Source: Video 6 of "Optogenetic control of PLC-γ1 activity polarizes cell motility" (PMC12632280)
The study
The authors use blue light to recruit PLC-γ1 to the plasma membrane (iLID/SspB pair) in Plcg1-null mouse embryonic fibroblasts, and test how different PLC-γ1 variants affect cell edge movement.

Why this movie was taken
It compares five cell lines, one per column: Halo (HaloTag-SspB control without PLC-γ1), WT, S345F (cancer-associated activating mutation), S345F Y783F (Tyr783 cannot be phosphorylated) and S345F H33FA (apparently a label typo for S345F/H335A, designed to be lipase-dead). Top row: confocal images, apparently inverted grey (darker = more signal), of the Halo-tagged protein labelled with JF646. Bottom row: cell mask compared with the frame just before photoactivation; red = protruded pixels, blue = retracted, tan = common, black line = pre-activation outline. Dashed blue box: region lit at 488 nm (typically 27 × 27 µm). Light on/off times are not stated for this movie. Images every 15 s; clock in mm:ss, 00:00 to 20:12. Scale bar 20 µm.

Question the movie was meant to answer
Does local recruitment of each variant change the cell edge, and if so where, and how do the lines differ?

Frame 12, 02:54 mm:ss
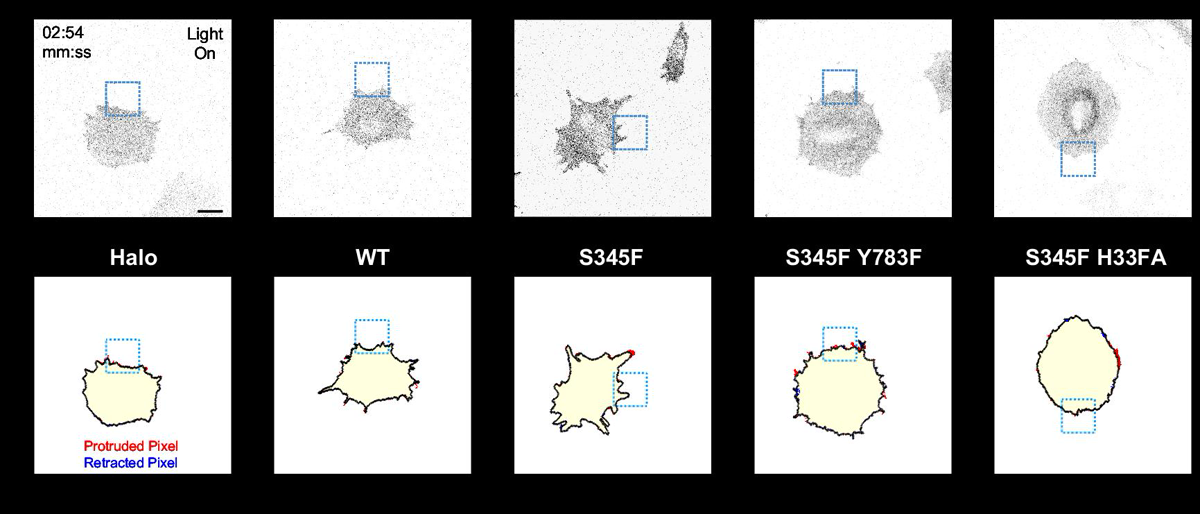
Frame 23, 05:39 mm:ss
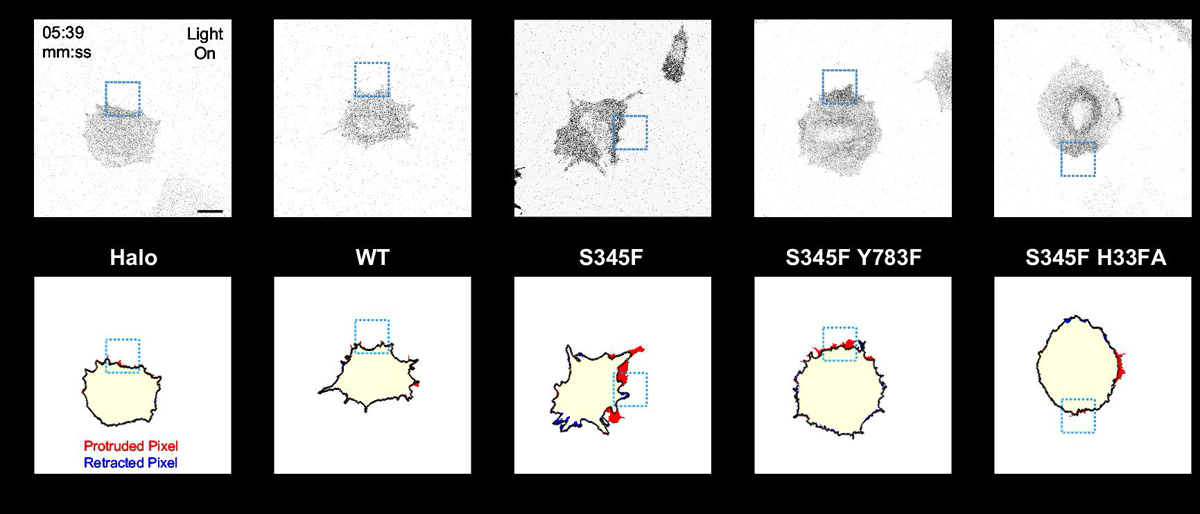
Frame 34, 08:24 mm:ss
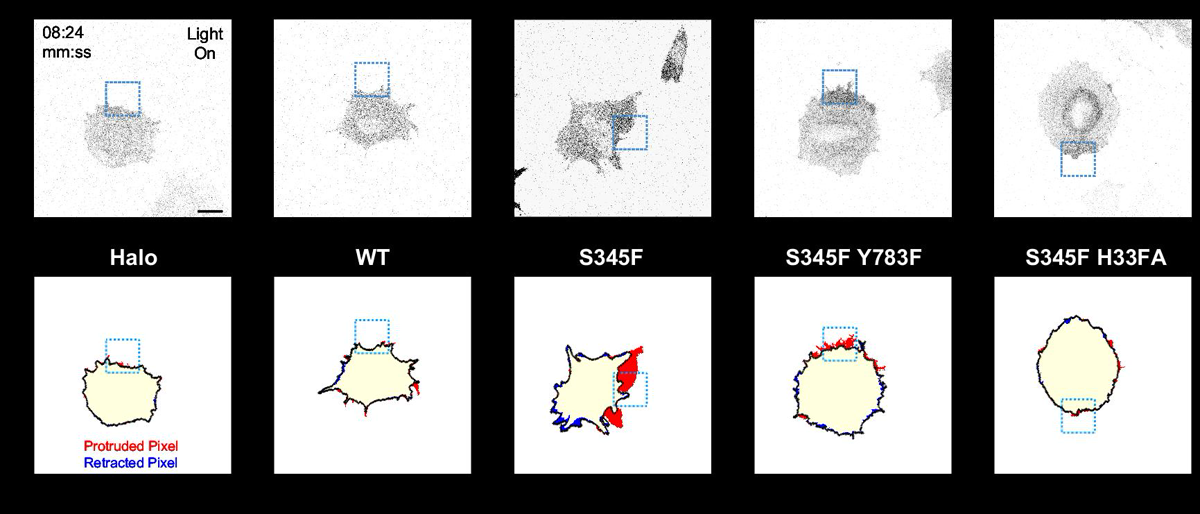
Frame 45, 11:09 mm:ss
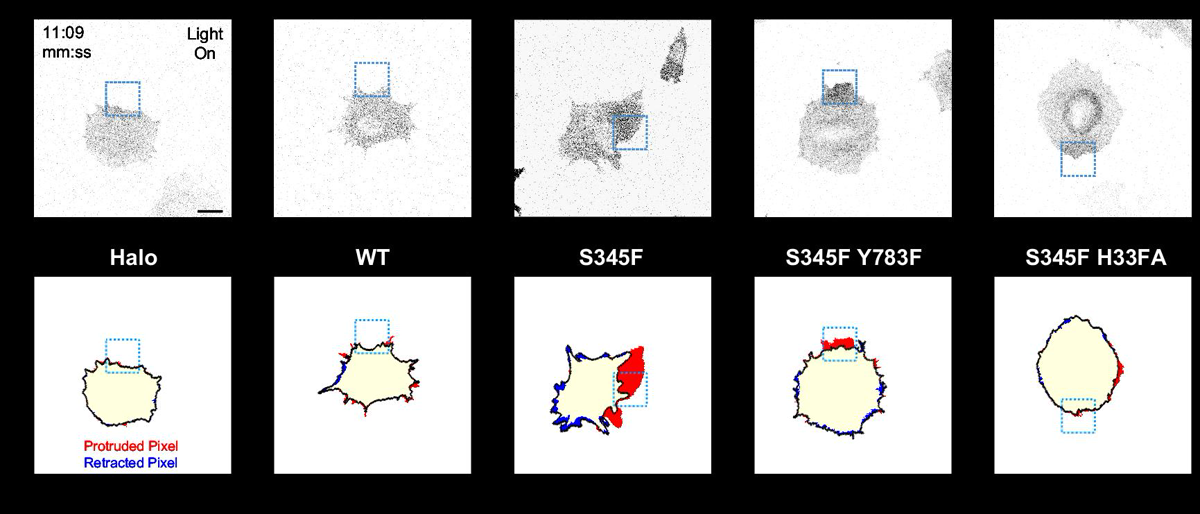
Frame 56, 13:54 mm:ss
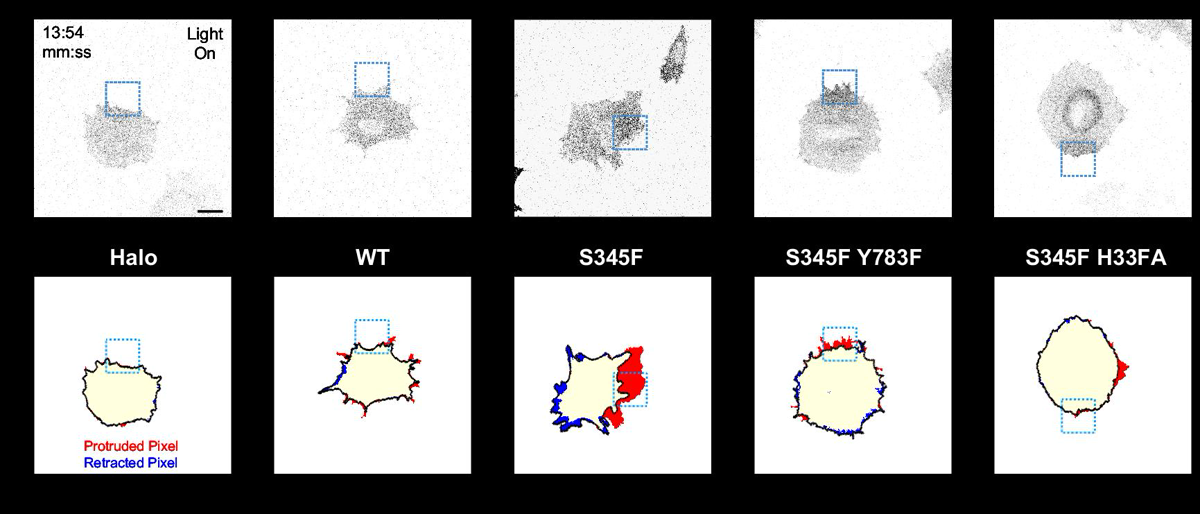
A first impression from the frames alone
S345F protrusion starts at the borders of the lit zone, while the spikes inside the box hardly lengthen at first. Seen: the first gains are a lobe just below the box and a sheet straddling the upper box border, while the mid-box margin stays as short spikes until the sheet moves down over it. New ground therefore arrives sideways along the edge instead of forming evenly across the lit margin. Inference: strong PIP2 loss in the middle of the box may hinder actin assembly or adhesion there, so that an intermediate dose at the borders protrudes best. Alternatively, the concave bay beside an already growing spike was primed. Known: PIP2 supports several actin and adhesion regulators, so a biphasic dose effect is plausible. The geometry of this one cell could also explain it.

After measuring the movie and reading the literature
Light-driven cell edge advances beside the box first
In one fibroblast lit at its spiky edge, new cell area first appeared at the two ends of the lit stretch and filled the middle minutes later; 1 of 5 other measured activations of the same mutant did the same, on an inwardly curved edge, while 4 of 5 started inside the lit stretch.

The test that would decide the cause, PIP2 or DAG imaging with graded light on smooth margins, is absent from these movies. What can be tested goes mostly against the dose idea.

When blue light recruits active PLC-γ1 S345F to one side of a fibroblast, that side advances. In the Video 6 cell the advance began at the ends of the lit stretch. After light on at frame 11, a lobe below the box passed 1 µm at 0.75 min and the bay across the upper border at 2 min; the central half waited until 4.75 min and the lower quarter until 9.75 min. Raw counts agree and show slight early loss at the mid-box spikes. Halo, WT and lipase-dead cells had no comparable gain in the lit arc.

One of five other S345F activations at the same nominal power repeats this: the second activation in Video 2, on an inward curve, where flanks led at 1.75-2.5 min and the centre followed at 4.5 min. The other four, including the same Video 2 cell lit first elsewhere, began within the lit arc. So strong light does not generally silence the centre. At fivefold lower power one cell still began at convex corners rather than the middle, though its box was larger. Recruited protein had no clear mid-box peak, but the measure is noisy. In favour of dose, the weaker-lipase Y783F cell is centre-first.

I infer that edge shape, adhesion and recent movement choose the starting sites. Both flank-first activations are on indented or spiky margins, and the upper spike was growing in the dark. The account is incomplete: in Video 6 the deepest bay filled early, Video 4 DMSO also moved more where deeper, and the lower lobe was retracting before light. Cause is untested.

The paper plots the pattern for this very cell: Fig. 7C shows red bands at the ROI borders, a pale centre and a sideways sweep. Figures 2-5, S2 and S3 were also viewed. The text describes protrusion 'within and proximal' to the ROI and calls inward curvature refractory, but not onset order. The source is the nearest paper opened; searches gave only abstracts. What remains new is the timing in two activations, an instance of known shape dependence rather than evidence that PLC blocks its own peak.

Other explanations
(1) Biphasic PLC dose, best at borders (about 10%). Needed tests: PIP2/DAG imaging (none in movies or paper for this experiment) and graded power on one smooth margin (not done). Against: 4 of 5 other 1x S345F activations begin in the lit arc; fivefold lower power did not move onset to the centre in V3 first (by eye), though the box was also larger; recruitment had no clear mid-box peak (frames 12-16: mid 1.21, just above 1.20, just below 1.08; frames 17-21: 1.11, 1.30, 1.32; pre-light SD 0.06-0.08). For: V2 second repeats it; weaker-lipase Y783F is centre-first (rho -0.78); the 0.1x cell of Fig. S3 fills the box (end-point only); calcium-chelated V5 BAPTA has no centre preference (rho 0.07).
(2) Chance flank activity in this cell (about 20%): upper spike was growing before light; but both flanks then grew for minutes and controls did not.
(3) Signal leaving the box meeting a permissive edge (about 12%): gains outside the box; D1165H in Fig. S2D also has strong bands outside its ROI. Does not alone explain the silent middle.
(4) Segmentation or box-registration artefact (about 3%): sheet and lobe visible in the raw panel; raw-to-mask box corners differed by up to 5 px in x, 2 px in y, partly from detecting the box line.

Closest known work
Nearest, and the only paper opened: PMC12632280 (source). Same: this cell's edge map (Fig. 7C), and inward-curvature ROI called refractory (citing refs 12, 44, 45, not opened). Left as new: only the stated order and timing, borders 0.75-2 min versus centre about 4.5-4.75 min, in 2 activations. PMC13225428 (JCB version): tried, not available. Search abstracts only, not opened: PMC12113259, optogenetic RhoA GEF, retraction or protrusion by GEF concentration, a between-cell dose switch; PMC10553818, optogenetic PI3K and local negative feedback of Rac, local inhibition in another system; PMC12527913, crawling at convex and purse-string at concave epithelial edges; PMC3914813, lamellipodia travelling along the perimeter; PMC5532237, Dictyostelium blebs favour concave regions, the opposite rule for another protrusion.

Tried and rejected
Concavity as the sole rule: fails in V6 and V4 DMSO. Pre-light protrusion as the sole rule: fails for the lower lobe (retracting) and mid-box (slightly gaining). Mid-box recruitment peak: not seen, but noisy; the strip 13-22 px above had pre-light SD 0.50 and was discarded. Automatic mapping failed for V2 second and V1 P867R; V2 second was then measured with a hand-read box. V3 and P867R rest on visual reading; P867R is mixed, with small early gains in the box and later border lobes. D1165H was not measured.

